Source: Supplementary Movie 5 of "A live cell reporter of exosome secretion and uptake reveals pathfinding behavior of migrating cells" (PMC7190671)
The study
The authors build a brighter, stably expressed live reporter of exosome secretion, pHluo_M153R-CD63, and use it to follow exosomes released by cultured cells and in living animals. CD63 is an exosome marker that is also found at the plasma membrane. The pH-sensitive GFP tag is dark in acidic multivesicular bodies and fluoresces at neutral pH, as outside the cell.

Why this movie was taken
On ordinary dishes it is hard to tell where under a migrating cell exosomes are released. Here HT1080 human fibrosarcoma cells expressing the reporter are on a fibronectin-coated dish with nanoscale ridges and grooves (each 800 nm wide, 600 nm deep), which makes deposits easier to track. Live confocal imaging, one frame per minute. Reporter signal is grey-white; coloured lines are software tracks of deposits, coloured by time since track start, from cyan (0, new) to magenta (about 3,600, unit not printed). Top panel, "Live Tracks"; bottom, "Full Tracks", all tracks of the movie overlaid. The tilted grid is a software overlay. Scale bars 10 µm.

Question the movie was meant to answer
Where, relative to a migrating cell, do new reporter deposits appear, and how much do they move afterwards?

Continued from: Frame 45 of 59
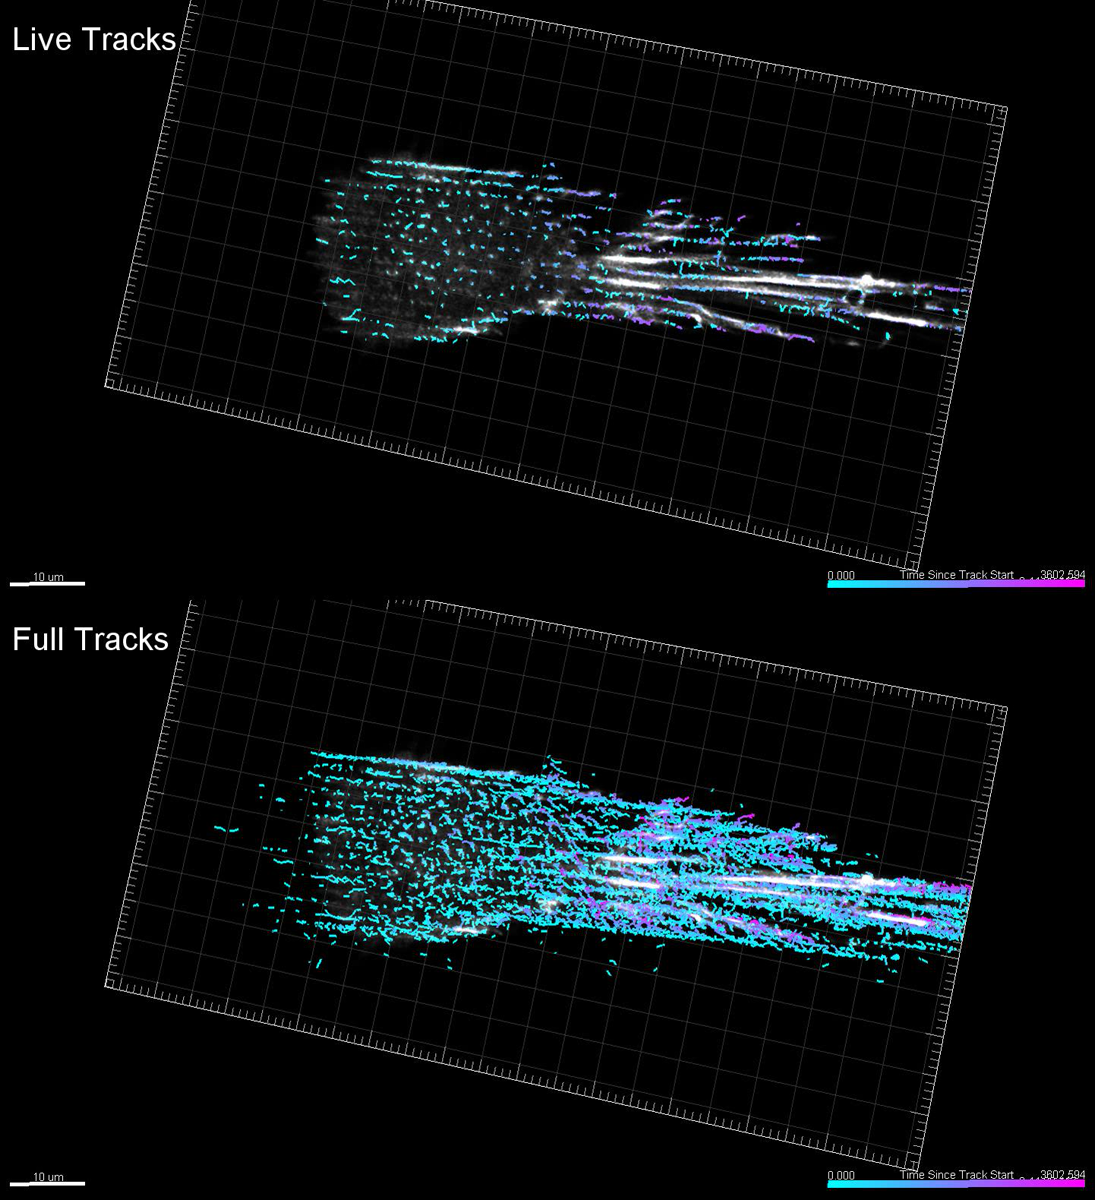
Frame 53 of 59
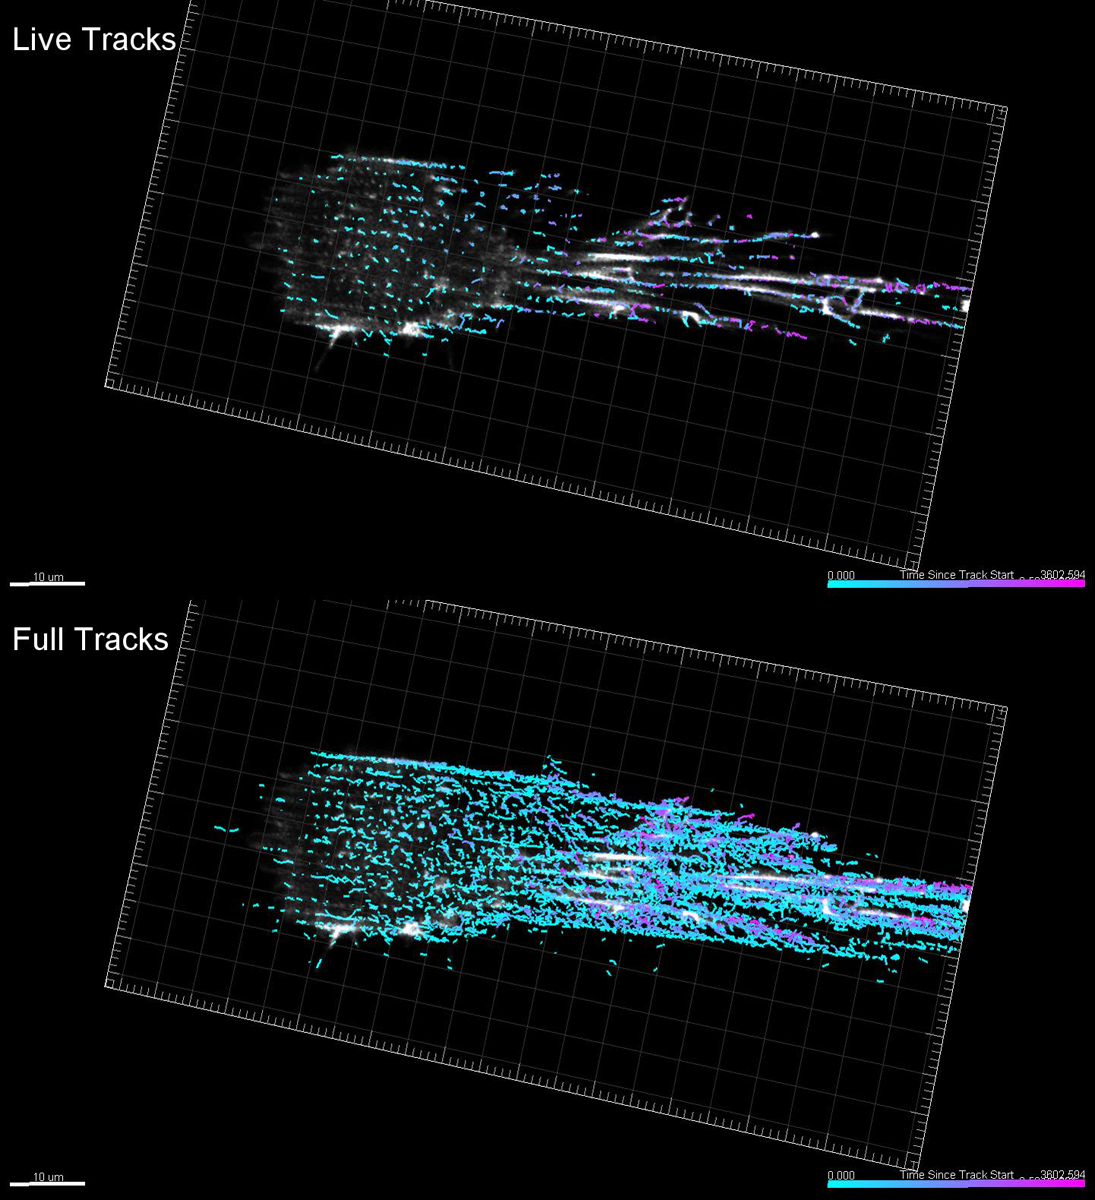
The cell body is now pulling away from its own strands. The front gains roughly 6–7 µm in 8 minutes and the dim rear margin about as much or slightly more, while the bright parts of the strands follow by only 2–3 µm, opening a gap bridged by thin, dim threads. The rear is probably releasing its adhesions and paying out membrane as retraction fibres.

More strands now bend or curl, especially in the tail and at the upper side, as slack or broken fibres would after losing tension, and a bright bead stands at the tip of an upper side strand. Broken fibre is therefore a likely part of what stays behind.

Along the upper rear flank, short rows of tracks that lay beneath or beside the body are now outside it and nearly unmoved. Most of them lie over ground that is almost dark, so most of the puncta they followed have faded around the time the cell uncovered them, and only a few still carry faint reporter. Those few could be deposits or thin membrane remnants.

The lower flank extends thin, shifting spikes across the ridges, probably filopodia, and brightens beside them. Exosome release could contribute, but membrane folding or ruffling is likelier at a moving edge.

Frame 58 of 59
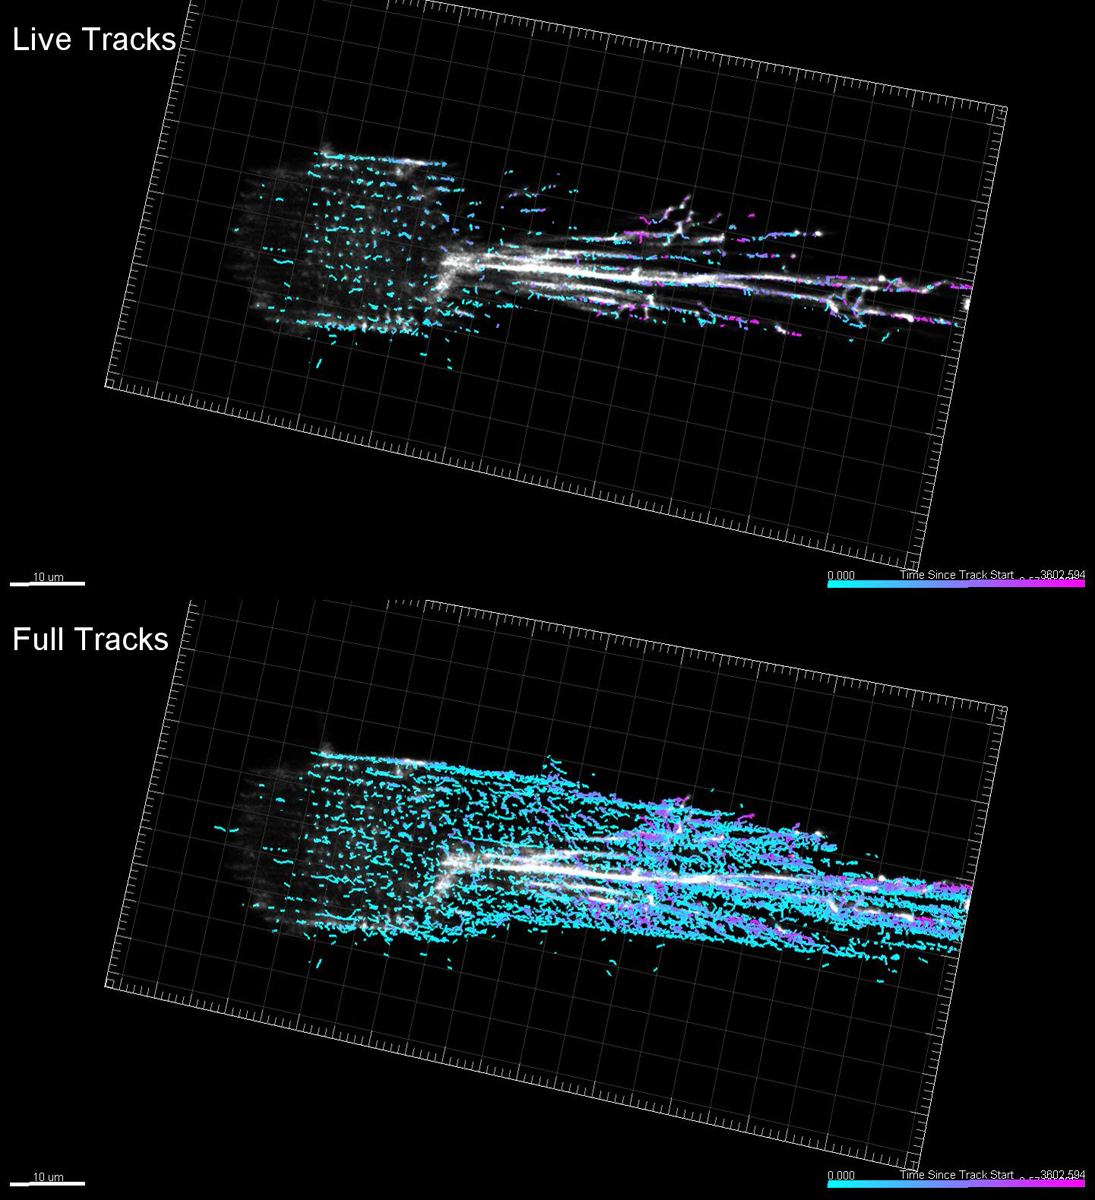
The cell is hauling its rear forward again: the rear margin moves about 8–9 µm in 5 minutes while the front gains only about 4 µm, so the body shortens. The margin sharpens into an angled, CD63-bright corner, probably folded membrane drawn together by actomyosin contraction. The lower-flank spikes and bright patches disappear as the lower rear edge brightens, which points to moving or folding membrane there rather than lasting deposits. The spikes leave short track lines beside the flank but no detectable reporter.

The dim threads behind the body more than double in brightness and thicken into bright strands right up to the new margin, mostly in the last 3 minutes. The central tail is therefore still joined to the cell, and its brightening suits membrane gathering or fibres bundling, though exosome release could add to it.

The outer ends of the side strands stay nearly in place with ageing tracks and clear signal, and a bright bead appears at the tip of the lowest one as the rest of that strand fades. They are the firmest candidates for substrate-held material. Off the upper rear flank only one or two short rows keep faint signal; the other track lines there cross dark ground. The reporter alone cannot tell exosomes from fibre remnants.

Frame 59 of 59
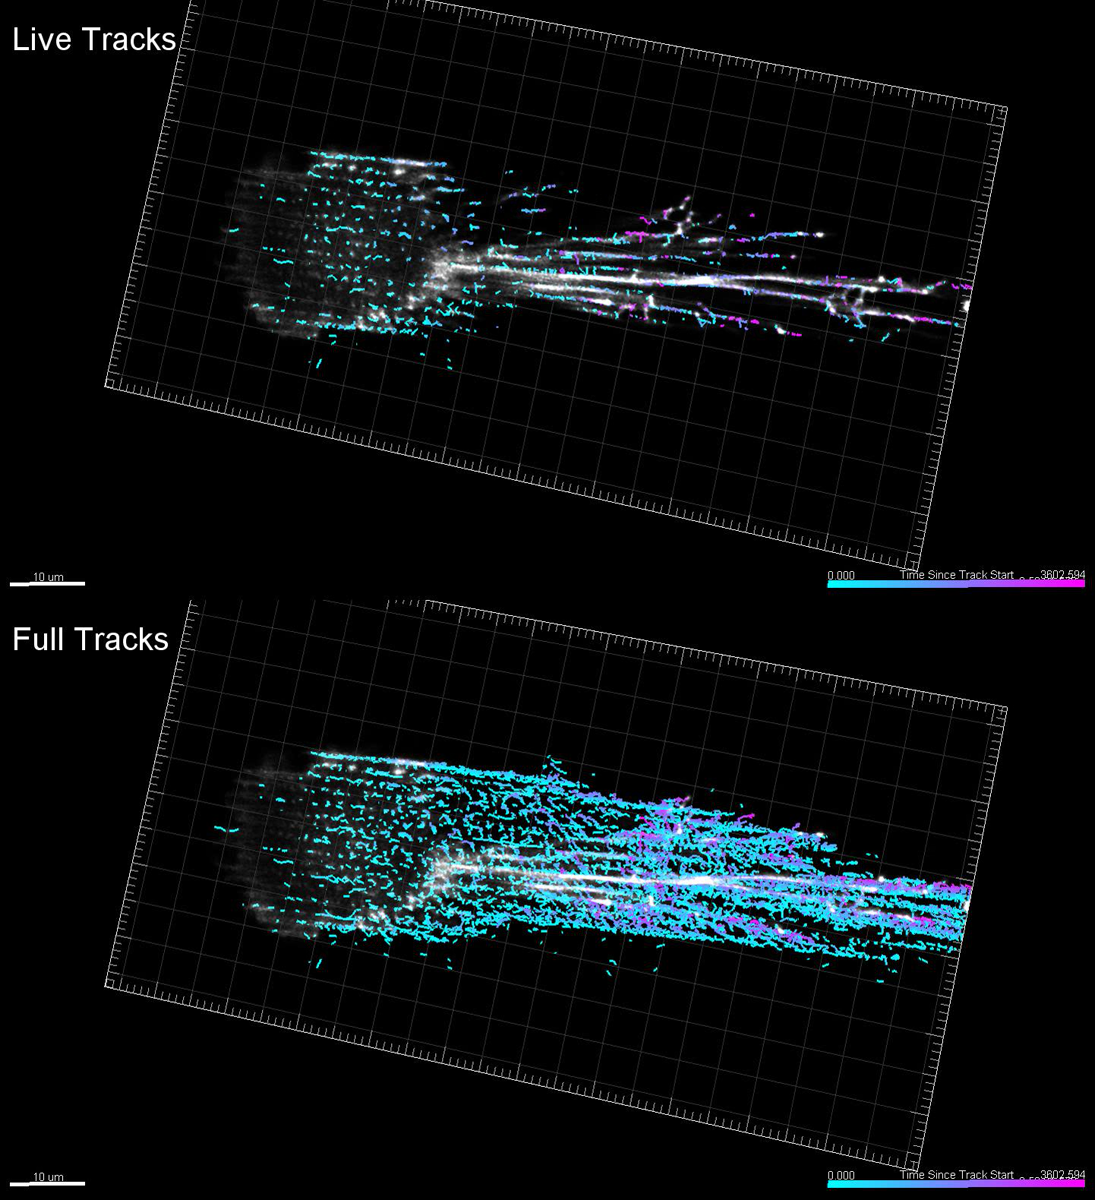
The cell keeps drawing its rear forward: in this last minute the margin moves about 1–2 µm while the front shifts by 1 µm at most. Its CD63-bright corner loosens into a diffuse, oblique band running down to the lower flank, and the strands just behind it dim and thin. The brightening noted one minute ago was therefore probably mostly membrane gathered under tension and now spreading, since fixed deposits should not fade so quickly.

Farther back, the strands, their curled ends and beaded tips hardly move. Across the movie, new tracks arise in two zones. Those at the leading edge mostly last only a few minutes, as membrane tips would. Those beginning about 7–12 µm behind it last longer. Most tracks shift only 1–2 µm, and the oldest lie along the tail and its side strands. That fits material released under the cell and held by the substrate. However, many puncta fade before or soon after the cell leaves them, few clearly isolated spots remain off the strands, and retraction fibres carry the same reporter, so the movie does not show how much of the trail is exosomes.

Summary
This HT1080 cell crawls along fibronectin-coated ridges, most likely by actin-driven protrusion in front and actomyosin contraction behind. Its pHluo_M153R-CD63 lights up wherever it meets neutral medium, both on exosomes released from acidic multivesicular bodies and on CD63 in the plasma membrane. Over 58 min the front advances roughly 47 µm, about 0.8 µm/min, staying dim while puncta keep appearing under the body behind it. The rear moves in bursts: CD63-bright membrane is drawn in from about 8 min, fastest at 14–18 min (about 3 µm/min), then nearly stalls by about 26 min. By 30–38 min a bright tail bundle and a compact block at its root have formed, and the block then loosens by 44 min. As the body withdraws, it leaves strands along the ridges, many of them probably retraction fibres. Some strands kink or curl from about 40 min, as if slack or broken. At 55–58 min the rear surges again, with the central tail still attached.

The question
Partly answered. New tracks begin in two zones: right at the leading edge, and again from about 7–12 µm behind it, with few between (frames 9, 15, 39). The edge tracks mostly last a few minutes and probably follow membrane tips; those farther back last longer. Most tracks move only 1–2 µm while the cell advances tens of micrometres, and the oldest end up behind the cell along its tail and side strands (frames 53, 59). This fits release under the cell onto a substrate that holds the material. Earlier work on HT1080 also found CD63 reporter not enriched in flat new protrusions, and a trail without paxillin that was judged to be mainly exosomes (PMC4435734). Here, however, many puncta fade under the body or around the time they are uncovered, drawn track lines outlast their spots by some minutes, and plasma membrane and retraction fibres carry CD63 too. Body signal also roughly halves over the movie, so bleaching may hide weak deposits. The movie shows where reporter appears and stays, but does not prove which spots are exosomes.

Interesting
First, strands curl, and bright beads sit on strands and at their ends (frames 53, 59). Some could be migrasomes, tetraspanin-rich vesicles known to form at the tips and branch points of retraction fibres (PMC10120322); CD63 is a tetraspanin. Low confidence; test with TSPAN4 co-labelling and correlative electron microscopy.

Second, the rear and tail brighten and fade within minutes (frames 15–23, 31–45, 57–59) while the front advances more steadily. Contraction may gather folded membrane that later spreads, although release or uptake could contribute. Moderate confidence for membrane gathering; test by co-imaging a general membrane dye and inhibiting myosin II.

Third, puncta form regular rows, and one transverse band brightens around 14 min, then fades. The retreating rear later slows and builds its compact block at about the same place, where many long-lived tracks lie. The band may mark strong adhesions that later anchor the fibres, or fusion sites or membrane contacts organised by the ridges. The pattern is clear but its cause is uncertain. Compare flat and differently spaced grooves, with an adhesion marker and with Rab27a depletion, used before to inhibit exosome secretion in HT1080 cells (PMC4435734).

